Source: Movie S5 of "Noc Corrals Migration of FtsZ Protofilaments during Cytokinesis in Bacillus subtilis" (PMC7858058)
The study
The authors grow B. subtilis at steady state in microfluidic channels and use time-lapse fluorescence microscopy to ask what Noc, a DNA- and membrane-binding protein linked to nucleoid occlusion, does to the division protein FtsZ. They compare wild type with a noc mutant.

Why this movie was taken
ZapA is a protein that bundles FtsZ protofilaments. This is the wild-type reference (strain DK8138, noc intact) for ZapA behaviour. Red (false colour) is constitutive cytoplasmic mCherry, which fills the cell body; a local drop in red along the cell's long axis is used to score division. Cyan (false colour) is ZapA-mNeongreen, fused at the C terminus of ZapA at its native chromosomal site; its signal is relatively weak. The view shows five horizontal rows of cells end to end, apparently separate microchannels. Cells grow in LB medium at 37 °C. 100 frames over 200 min, one frame every 2 min. No scale bar or clock is printed.

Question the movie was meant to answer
Where is ZapA in growing wild-type cells, and how does its position change over time as cells grow and divide?

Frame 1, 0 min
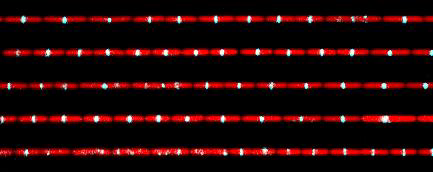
Each channel holds a file of *B. subtilis* rods that elongate along their sides and divide across the middle. From other work, FtsZ polymerises into treadmilling filaments under the membrane, and these condense into a Z ring that directs septal wall synthesis. ZapA bundles those filaments, so ZapA-mNeongreen should report where FtsZ is gathered, although it is not FtsZ itself. The Min system discourages assembly at the poles, while Noc, bound to both chromosome and membrane, has been thought to keep division off the nucleoid. Here noc is intact, so the movie sets the normal pattern of ZapA movement against which the mutant can be judged.

Most cells already carry one compact ZapA band near midcell, spanning the cell's width, with cytoplasmic mCherry extending to either side. They are therefore probably committed to a division site but have not yet separated their cytoplasm there. The mCherry gaps between neighbours mark completed divisions, and most lack a ZapA focus, suggesting that ZapA leaves finished septa. A minority of cells show several weaker, scattered patches instead, perhaps rings still assembling or ZapA being redistributed, though the weak signal makes some of this speckle uncertain. The mixture of states fits unsynchronised growth; a single frame cannot order them.

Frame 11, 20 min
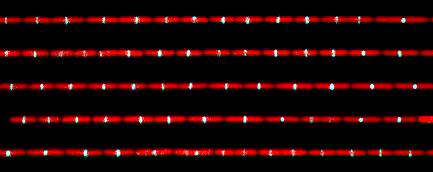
The ZapA population has turned over by about one round of division: rings close, release their ZapA, and new rings gather in the daughters. Cells slide along the channels as they grow, so I am following local groups rather than every lineage. In several cells, the band spanning the width shrinks to a small central dot, as expected if the ring narrows with the ingrowing septum. Elsewhere ZapA goes from a tight focus to speckle along the cell bodies within about 2 to 4 min, then regathers over roughly 6 to 10 min into patches and bands near the middle of shorter cells. At 10 min ZapA also softens toward one end of every channel and sharpens again by 12 min; that is focus, so I do not count it as release. By 20 min most cells again carry one midcell band, with a few still diffuse.

This supports the redistribution reading of the scattered cells seen at the start: they were probably just-divided pairs rebuilding rings. The fast loss and quick return suggest ZapA is reused as FtsZ filaments disassemble and recondense, although new synthesis could contribute.

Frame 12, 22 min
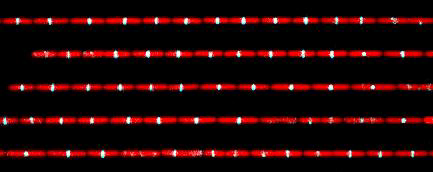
The most advanced rings finish and release their ZapA, while cells just behind them in the cycle tighten theirs. Small central dots seen at 20 min in four channels are replaced by speckle two minutes later. In one cell the signal spreads along much of the cell body. In others, weak patches already lie on either side of the old site, near the future middles of the two daughters. First regathering can therefore begin within 2 min, sooner than the 6 to 10 min I gave, which fits better as the time to a compact band. Elsewhere, loose patches from 20 min sharpen into bands.

The dots come before the dispersal, so they are probably the last stage of constriction. ZapA most likely scatters because the FtsZ filaments it binds come apart at closure and reassemble in the daughters.

Neighbouring bands also move apart by roughly 7%, as expected for fast growth with a doubling time near 20 min. The lengthening cells push their neighbours along the channels, so much of the apparent change is transport.

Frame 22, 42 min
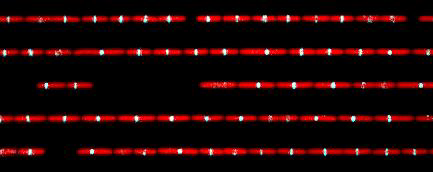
The cells complete roughly another round of division, and the ZapA pattern returns to one band in most cells, as expected at steady state. By 26 to 28 min, groups of neighbours have already passed through dispersal and carry fresh, fainter bands at about two-thirds of the spacing seen in undivided cells, so each new daughter builds its own ring. Speckle is widespread around 32 min, and bands are common again by 36 min. In one channel, spacing between bands then grows by about 20% in 6 min, supporting the doubling time near 20 min. Rings therefore persist through much of elongation, while the scattered state is brief.

One refinement: the field is unsynchronised, but neighbours often share a phase, probably because they are close relatives.

Some files also break apart into separate cells, presumably after autolysins cut the septal wall. Cells flanking the widening gaps keep ZapA near midcell or scattered, not at their exposed poles, consistent with Min excluding FtsZ there.

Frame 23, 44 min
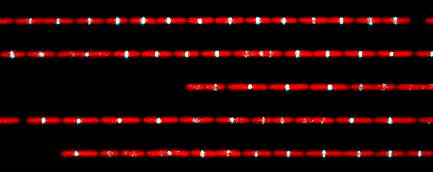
Several of the most constricted cells dismantle their rings, and ZapA begins moving to the daughters' division sites before the old ring has completely gone. In the second channel, a compact central dot gives way to a weaker remnant at the old site, with speckle near each prospective daughter midcell. Another dot there leaves a faint remnant and scattered signal. Two dots, in the third and fourth channels, are instead replaced by flanking speckle without a clear remnant. Disassembly and reassembly therefore probably overlap, with FtsZ filaments and bound ZapA leaving the closing septum while some remain, rather than all at once at closure as I suggested at 22 min.

Daughters further along gather scattered ZapA into firmer patches, notably in the first channel, while most undivided cells keep their bands.

In the second channel, band spacing rises about 5% in 2 min, giving a doubling time nearer 25 min. Growth also closes a gap in the first channel, while a fourth-channel file separates. The end pieces that disappear from the third channel, a two-cell fragment, and the fifth were transported, not lost by death.

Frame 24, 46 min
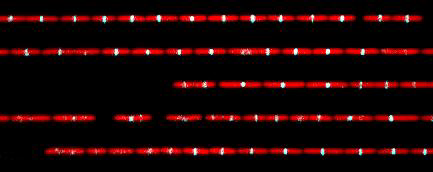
Several cells finish handing ZapA from the closing septum to the daughters' sites, and the two daughters need not load equally. In the second channel, the remnant seen at 44 min is gone: one daughter now has a firm midcell patch, its sister only faint speckle. Another dot in that channel breaks into speckle. In the fourth, one dot fades to a weak remnant, and another gives way to patches in both daughters. A remnant there and in the fifth channel supports the overlapping handover, which probably takes just a few minutes.

In one isolated fourth-channel cell, ZapA keeps its midcell focus while a weaker patch spans the cell off to one side. This may be filaments leaving for a daughter site before the old ring is gone, though a single frame cannot establish that.

Undivided cells mostly keep their bands and lengthen about 6% in 2 min, giving a doubling time near 23 min. Files break in the first and fourth channels, so the large displacements there are transport.

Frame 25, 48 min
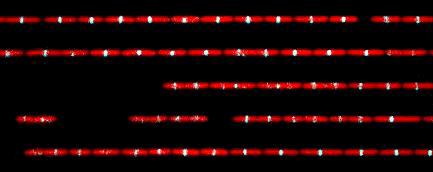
ZapA moves from closing septa to the daughters' sites in several related cells at slightly different stages. In the third channel, three neighbours that each held a compact dot at 46 min have diverged. One keeps a smaller dot with a weak patch in one daughter half, the next has a fading dot beside speckle, and the third has lost its dot and carries a patch in each half. The third shows no obvious mCherry gap at the old site, so ZapA probably leaves around final closure, before separation is resolvable.

The isolated fourth-channel cell, identified by its order and length, has replaced its midcell focus with signal in both halves. This supports the handover guessed at 46 min over a misplaced ring.

Lagging daughters also catch up: second-channel speckle gathers into patches, and several fifth-channel patches firm up. Unequal loading therefore looks transient. Undivided cells keep their bands, which move about 7% further apart, giving a doubling time near 21 min.

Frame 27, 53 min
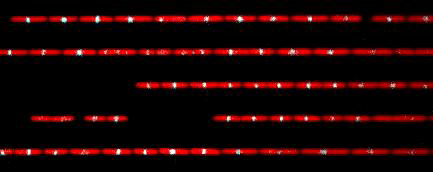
Closing rings hand ZapA to daughters in quick succession. In the second channel, three neighbouring cells that held compact dots at 48 min now carry weak patches in both daughter halves. The least advanced also keeps a patch near the old site, whereas the middle cell has an mCherry gap there. This strengthens the view that ZapA relocates around final closure, with a brief overlap between old and new sites.

The three third-channel neighbours have completed the same sequence: each is now a pair of daughters, mostly with narrow midcell patches and visible mCherry gaps. Regathering can therefore take about 4 min, faster than my earlier 6 to 10 min, probably because ZapA rejoins FtsZ filaments already collecting at the new sites. A detached fourth-channel pair also firms its patches as the gap deepens.

ZapA looks fainter toward one end of all five channels, including most fifth-channel bands. This simultaneous softening probably reflects focus, so I would not count it as coordinated ring disassembly.

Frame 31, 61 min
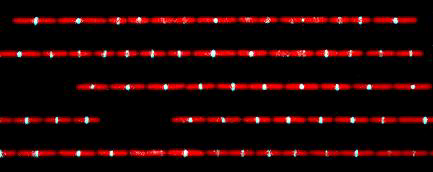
The file of relatives in the third channel moves from ring assembly towards constriction almost together. Its weak 53 min patches become full-width ZapA bands within about 4 min, and by 61 min many have narrowed to compact dots, probably as FtsZ rings tighten ahead of septum closure. Spacing among its ten leading cells grows about 30% in 8 min, a doubling time near 20 min, so rings mature while the cells elongate.

The six second-channel daughters of the three cells followed earlier now each carry one band, confirming that ZapA relocates to both daughters. Handover time varies: the 4 min case is the quick end, since one dividing second-channel cell stays speckled for about 6 min and a first-channel pair takes about 8 min to rebuild bands.

New handovers begin too. A first-channel dot shrinks to a remnant flanked by patches in both daughter halves, again showing overlap, while a bright fifth-channel band becomes speckle within 4 min.

The simultaneous fading at 53 min reversed within 2 min, supporting focus as its cause.

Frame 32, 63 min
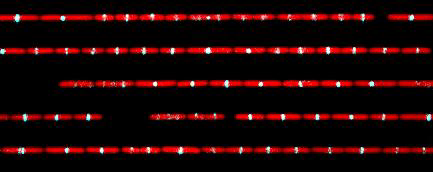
The relatives in the third channel begin passing from constriction to handover, but not all together. Cells at both ends of the file lose their compact dots within 2 min, leaving ZapA speckle along their bodies, and one farther inside frays into a weaker patch. Most between them keep tight dots, so shared ancestry aligns their cycles only to within a few minutes. Two fourth-channel relatives also hand over: one is speckled, while its neighbour already has a patch in each half. Neither shows a clear mCherry gap at the old site, again suggesting that FtsZ filaments release ZapA around closure, before separation is resolvable.

Daughters further along regather it. Speckled cells in the second and fifth channels now carry paired patches, and the first-channel remnant seen at 61 min has gone, leaving a patch in each half. Another dot there has shrunk between new flanking patches, repeating the overlap.

Second- and third-channel spacing grows about 6%, so elongation continues through handover.

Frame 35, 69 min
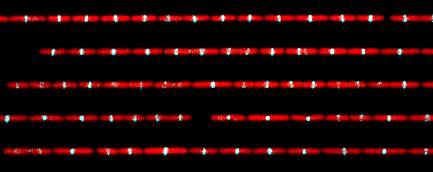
The third-channel relatives finish handing over ZapA, one cell after another. The cell that was fraying at 63 min carries two daughter patches within 2 min, while its neighbour has become speckled. Other dots then disperse, and by 69 min only one of the seven relatives between the end cells still has its single ring. With that one still to go, shared ancestry sets division time no more tightly than about 6 min. The reason for the laggard is unclear.

The end cells show recovery: four daughters now carry signal near their middles, from loose speckle to firm bands. The two detached fourth-channel cells, speckled at 65 min, similarly carry four midcell patches or bands 4 min later. This again suggests that ZapA rejoins FtsZ already collecting there.

Nearly all first-channel cells have a single band, and two second-channel dots have each become daughter pairs. A long fifth-channel cell keeps its bright ring, so elongation alone does not trigger release. Undivided fourth-channel spacing grows about 18%, a doubling time near 25 min.

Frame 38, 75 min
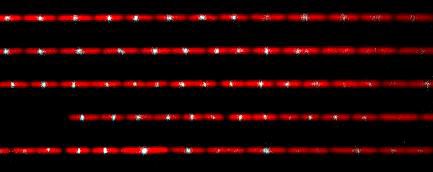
The last of the third-channel relatives hands its ZapA to its daughters, roughly 12 min after its earliest relatives, so shared ancestry sets division time only loosely. This laggard keeps a compact dot flanked by weak speckle at 73 min, then carries a patch in each half by 75 min, so its daughters probably had FtsZ filaments ready to take up ZapA.

In the fourth channel, three neighbouring dots break up by 71 min and become paired patches by 73 min, the third pair weakest. Two other cells there go speckled one after the other, then leave with the departing end of the file, by transport.

The long fifth-channel cell still holds its bright ring. Second-channel spacing grows about 20%, a doubling time near 22 min.

ZapA fades toward one end at 75 min while mCherry gaps blur there too, so focus probably explains most of it, and I would not score releases in that region.

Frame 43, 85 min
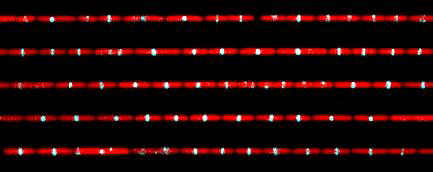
Rings in the long fifth-channel cell and its neighbour loosen after their relatives have already divided. The long cell, which has held one ring since at least 53 min, keeps its bright midcell ZapA until 83 min, then by 85 min shows a weaker focus with patches to either side, one close to a cell end. This probably begins its delayed handover, so its ring was probably slow rather than permanently stalled. The neighbour turns speckled in the same 2 min.

In the third channel, one dot frays to a remnant beside speckle, then becomes scattered signal in both halves, again showing overlap. Second-channel daughters gather speckle into full-width bands within about 4 min, and first-channel cells start a new handover round.

Most fourth-channel relatives keep their rings for the whole interval while spacing grows about 31%, a doubling time near 25 min. Beside them, a cell whose compact dot was present at 73 min and gone by 77 carries only faint speckle through 85 min. A shallow mCherry dip persists at its middle, so it is probably an unseparated daughter pair that is slow to rebuild rings.

Bands faded at 75 min returned within 2 min, confirming focus as the cause.

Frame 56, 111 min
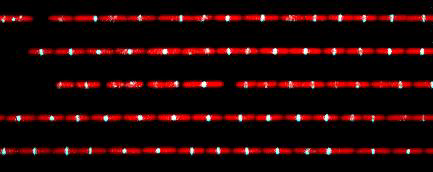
Most cells complete about one more round of ring use and replacement, and the fourth channel shows it best. Its compact ZapA dots begin dispersing at 87 min and follow one another until about 101 min, passing through speckle and paired patches before returning as daughter bands. By 111 min many have tightened into dots again as the cells lengthen. Two sisters near one end of the view, whose mother released at 89 min, release their own rings at 107 and 109 min. Each generation therefore probably rebuilds its FtsZ rings from dispersed filaments, and some cells do so in under 20 min.

The long fifth-channel cell replaces its central focus with two bands by 89 min, one at a cell end rather than near the middle of that half. No mCherry gap is clear at the old site before it leaves view, so its division remains unproven.

The third-channel file breaks into short pieces, probably after its septal walls are cut. A midcell dot there disperses at 107 min, and part of its ZapA gathers at one end of the cell, which the break leaves as an exposed pole by 111 min. This is an exception to the pole avoidance I described at 42 min. It may be a transient cluster of filaments rather than a division ring.

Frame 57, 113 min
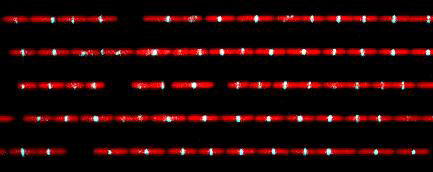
The fourth-channel relatives begin another ZapA handover, roughly 20 min after their mothers released theirs between 91 and 95 min. One compact dot becomes a loose patch in each half of its cell, the next frays into speckle while keeping a central focus, and one near the end of the file fades. Most relatives still hold rings, so a shared cycle again ends unevenly. Bands there move about 6% apart, a doubling time near 25 min, so ring renewal roughly keeps pace with growth.

Two second-channel dots also loosen into speckle, with weak signal near the cells' shared boundary, perhaps ZapA in transit. Daughters further along in the first and third channels gather speckle into firmer patches.

The third-channel ZapA patch near a cell end has now lasted 6 min, and a short cell at another exposed end firms an off-centre patch. That makes "transient" at 111 min less certain, but neither patch shows division.

Files break in the first, fourth and fifth channels; their large displacements are transport.

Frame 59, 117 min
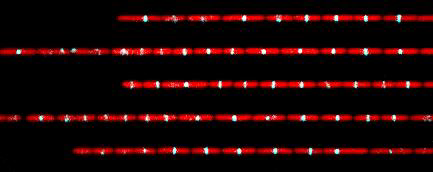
A group of fourth-channel relatives carries ZapA through a complete handover, probably as FtsZ filaments leave closing rings and condense in the daughters. One compact dot at 113 min is speckle by 115 and a patch in each half by 117. The two neighbours already loosening at 113 min also carry paired patches. Another dot frays farther along while the relative between them keeps its ring, so release does not simply spread from cell to cell.

In the second channel, a bright focus similarly disperses and regathers as two unequal patches. Two fifth-channel dots become speckle, then one firmer patch apiece, again suggesting uneven early loading.

Signal at the second-channel boundary sharpens into a band, then appears as off-centre patches on either side. My "in transit" reading at 113 min is therefore less likely; filaments may be clustering near these poles.

Fourth-channel ring spacing grows about 12% in 4 min, again a doubling time near 25 min. End pieces leave the first, third and fifth channels by transport.

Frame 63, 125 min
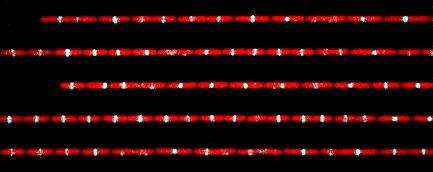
The daughters of the fourth-channel relatives complete the rebuilding that followed handover. The weak patches of 117 min become full-width ZapA bands in most cells by 125 min, probably as FtsZ filaments condense into rings. Spacing among the six leading bands grows about 14% from 121 to 125 min, a doubling time near 21 min.

Sisters again load unequally. The fourth-channel cell that was fraying at 117 min has released by 119; one daughter has a firm band by 121 min, while the other holds only speckle through 125. Third-channel sisters behave alike: one has a band at 121 min while the other is speckled, with a patch by 125. The first channel's end cell shows how fast handover can be: its compact dot at 123 min is replaced two minutes later by a band in one half and a weaker patch in the other.

The second-channel patches near the shared boundary disperse by 121 min, and nearby signal then gathers closer to midcell. That favours transient filament clusters there. However, the third-channel patch first seen near a pole at 107 min persists as a compact focus, in a cell with no midcell band. It might be a persistent cluster or an off-centre ring, but no division at that site is resolvable yet.

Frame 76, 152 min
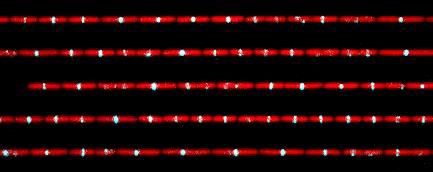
The fourth-channel relatives complete another ZapA cycle. All 13 in view hold rings at 133 min; by 137 min two have dispersed theirs, one already with a patch in each half, and by 143 min speckle and paired patches are common. Relatives followed singly release 18 to 30 min after their mothers. The firm sister of the unequal pair formed at 119 min releases at 137, whereas the weak one, which gains a thin band only by about 131, releases at 149. Slow loading may therefore delay division. Bands move about 12% apart in 4 min, and by 152 min new daughter bands are back near their 125 min spacing. Ring renewal therefore keeps pace with growth on average.

Fifth-channel relatives keep bright rings as they lengthen about 11% from 147 to 152 min. Two farther along replace dots with daughter patches, one pair clearly unequal. A loose patch at 143 min tightens by 147 without handover, so loosening alone does not show that FtsZ is leaving.

The third-channel near-pole focus narrows to a dot by 129 min, then weakens as a patch at last appears near midcell from 131 min; a polar remnant is still there as the cell exits at 137. The focus has lasted about 30 min, longer than a doubling. Its fading as midcell loads suggests a filament cluster that competed for FtsZ, though division there stays unresolved.

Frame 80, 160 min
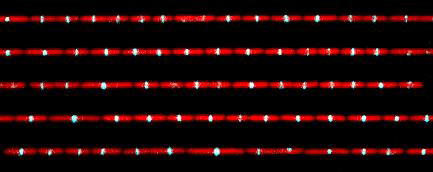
The fourth channel's relatives spend these 8 minutes building and keeping rings, while related cells in other channels hand theirs over. Patchy ZapA bands become compact and bright as FtsZ filaments presumably gather and tighten. Twelve neighbouring sites move about 25% further apart, a doubling time near 24 min, with no release yet.

In the first channel, three neighbours pass ZapA on at different moments: one is speckled by 154 min, the next has daughter patches by 156, and the third then keeps only a remnant amid speckle. By 160 min their six daughters all carry bands, just as the adjacent cell's dot breaks into speckle. A second-channel dot similarly becomes two patches by 156 min and two bands by 160, whereas a cell already speckled at 152 has only weak daughter bands by then, so rebuilding speed varies.

One fifth-channel cell keeps its bright ring while both neighbours hand over, so release is probably timed within each cell. A third-channel file also separates, leaving no ZapA cluster at the newly exposed poles.

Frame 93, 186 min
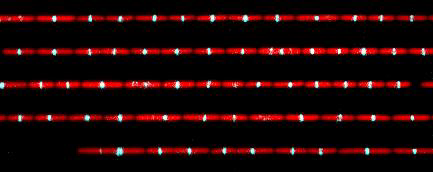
Related cells pass ZapA on one at a time, as a detached fifth-channel piece shows. Three neighbours hold compact dots at 174 min. The middle one is replaced by daughter signal by 178 min, and one neighbour by two bands by 182. The other is reduced to a remnant amid speckle at 182, then becomes two bands by 186. Two farther cells keep their rings throughout, so release is probably timed within each cell as its septum closes. With both ends of the piece visible, it lengthens about 13% in each 4 min, giving a doubling time near 22 min without relying on ring spacing.

Fourth-channel cells hand over mainly between 164 and 174 min, then rebuild bands that return near their 160 min spacing. Two sisters whose mother released at 149 min differ sharply. The one that gathered a firm band at once releases at 170, after 21 min, while the one that held only a faint band until about 164 still keeps its ring at 186. As with the earlier unequal pair, the slow loader runs late. Another cell's dot at 182 min is speckle by 186 while its neighbours keep bands. A third-channel dot does the same beside a bright ring.

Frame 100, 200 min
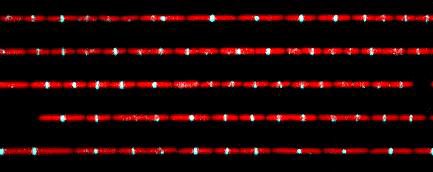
Relatives in the fourth channel hand ZapA over one by one right up to the end. One dot becomes patches in both daughter halves by 198 min. Two more follow by 200: one is speckled, the other already a pair of patches. A ring between them stays intact, consistent with release timed by each cell's own septum closing. The slow sister still banded at 186 min releases by 188, about 39 min after its mother. Measured from the exposed end, this file lengthens about 34% from 190 to 200 min, a doubling time near 24 min.

Rebuilding speed varies more. A third-channel dot at 194 min becomes two bands by 200. A nearby cell instead gathers a compact band at 192 min, loses it within 2 min and stays speckled through 200, lengthening more slowly than its neighbours. Its FtsZ filaments may have condensed without stabilising, so the scattered state is not always brief, as I said at 42 min.

In the fifth channel, a long end cell firms a second band beside its first, with no clear mCherry gap between them. The bands sit near one-third and two-thirds of its length, so one cell with two rings seems likelier than two unresolved daughters, though a hidden septum remains possible.

Overall, wild-type ZapA cycles from midcell band to constricting dot, then regathers in both daughters.

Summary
*B. subtilis* rods elongate, divide across the middle and stay in files until they separate. From other work, FtsZ filaments gather loosely, condense into a thin ring, then constrict (PMC8079713), and ZapA placement mirrors that ring (PMC10780868). Most cells carry one midcell ZapA band; about one in five lacks a compact one in a typical sharp frame. As cells lengthen, bands narrow to dots over roughly the last 10 min before release, probably as the septum closes. The dots then become speckle or patches, and bands regather near both daughters' middles. ZapA probably redistributes as FtsZ filaments leave the old site and condense at new ones, sometimes with brief overlap (44, 48 and 61 min).

Fourth-channel relatives repeated this in loose rounds beginning near 87, 107 to 113, 135 and 164 min, each spread over about 10 min or more. Relatives followed singly released 18 to 39 min after their mothers, while the files doubled about every 22 to 25 min. Rebuilding usually took 4 to 10 min. Relatives and even sisters released 12 to 18 min apart, suggesting timing within each cell. Files broke and slid along the channels, so long lineages are incomplete. Recurrent brief fading toward one end of the field, as at 10, 53, 75 and 190 min, was loss of focus.

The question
In growing wild-type cells, ZapA sits mainly in one midcell band, which narrows to a dot, disperses and is replaced by signal near both daughters' middles. The movie answers this clearly for the overall pattern. Bands are common at 0 min. The second channel shows dots at 48 min, paired patches at 53 and single daughter bands by 61; the fourth repeats the sequence from 113 to 125 min.

It only partly resolves the route: 2 min sampling and weak signal cannot separate filament movement from disassembly, reuse or new synthesis. In earlier work, Min dissolves old FtsZ rings and recycles their subunits to midcell (PMC7078482). Closure relative to release is also uncertain: the mCherry gap keeps deepening for at least 16 min after ZapA leaves, as expected if the septum forms before the cells indent and separate (PMC7078482). Noc's role needs the mutant comparison.

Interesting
1. Sisters can load ZapA unequally, and in two fourth-channel pairs the slow loader released late: 30 against 18 min after the mother (149 and 137 min), then 39 against 21 (188 and 170 min). One daughter may capture more FtsZ, leaving its sister's ring to mature later. I am sure of these two pairs, but not that the link is general. Imaging FtsZ and ZapA together every few seconds, with photoconversion of the old ring and scoring of many sisters, would test it.

2. ZapA sometimes clusters near poles. Second-channel patches lasted a few minutes (115 to 117 min), but a third-channel focus lasted from 107 to 137 min in a cell line that gained midcell signal only from 131, as the focus faded. It may be filaments that escaped Min and competed with midcell for FtsZ. The persistence is clear; its nature is uncertain. FtsZ, Min and membrane labels would show whether it was a ring and whether it divided.

3. Not every wild-type cell keeps to one prompt midcell ring. A long fifth-channel cell held its ring from at least 53 to 83 min, then formed two bands by 89, one at a cell end. Another carried bands near one-third and two-thirds of its length by 192 to 196 min. A third-channel cell formed a band at 192 min and lost it within 2 min. The patterns are clear, but hidden septa are possible. Membrane and wall-synthesis labels, followed over many lineages, would test whether septum closure sets release.

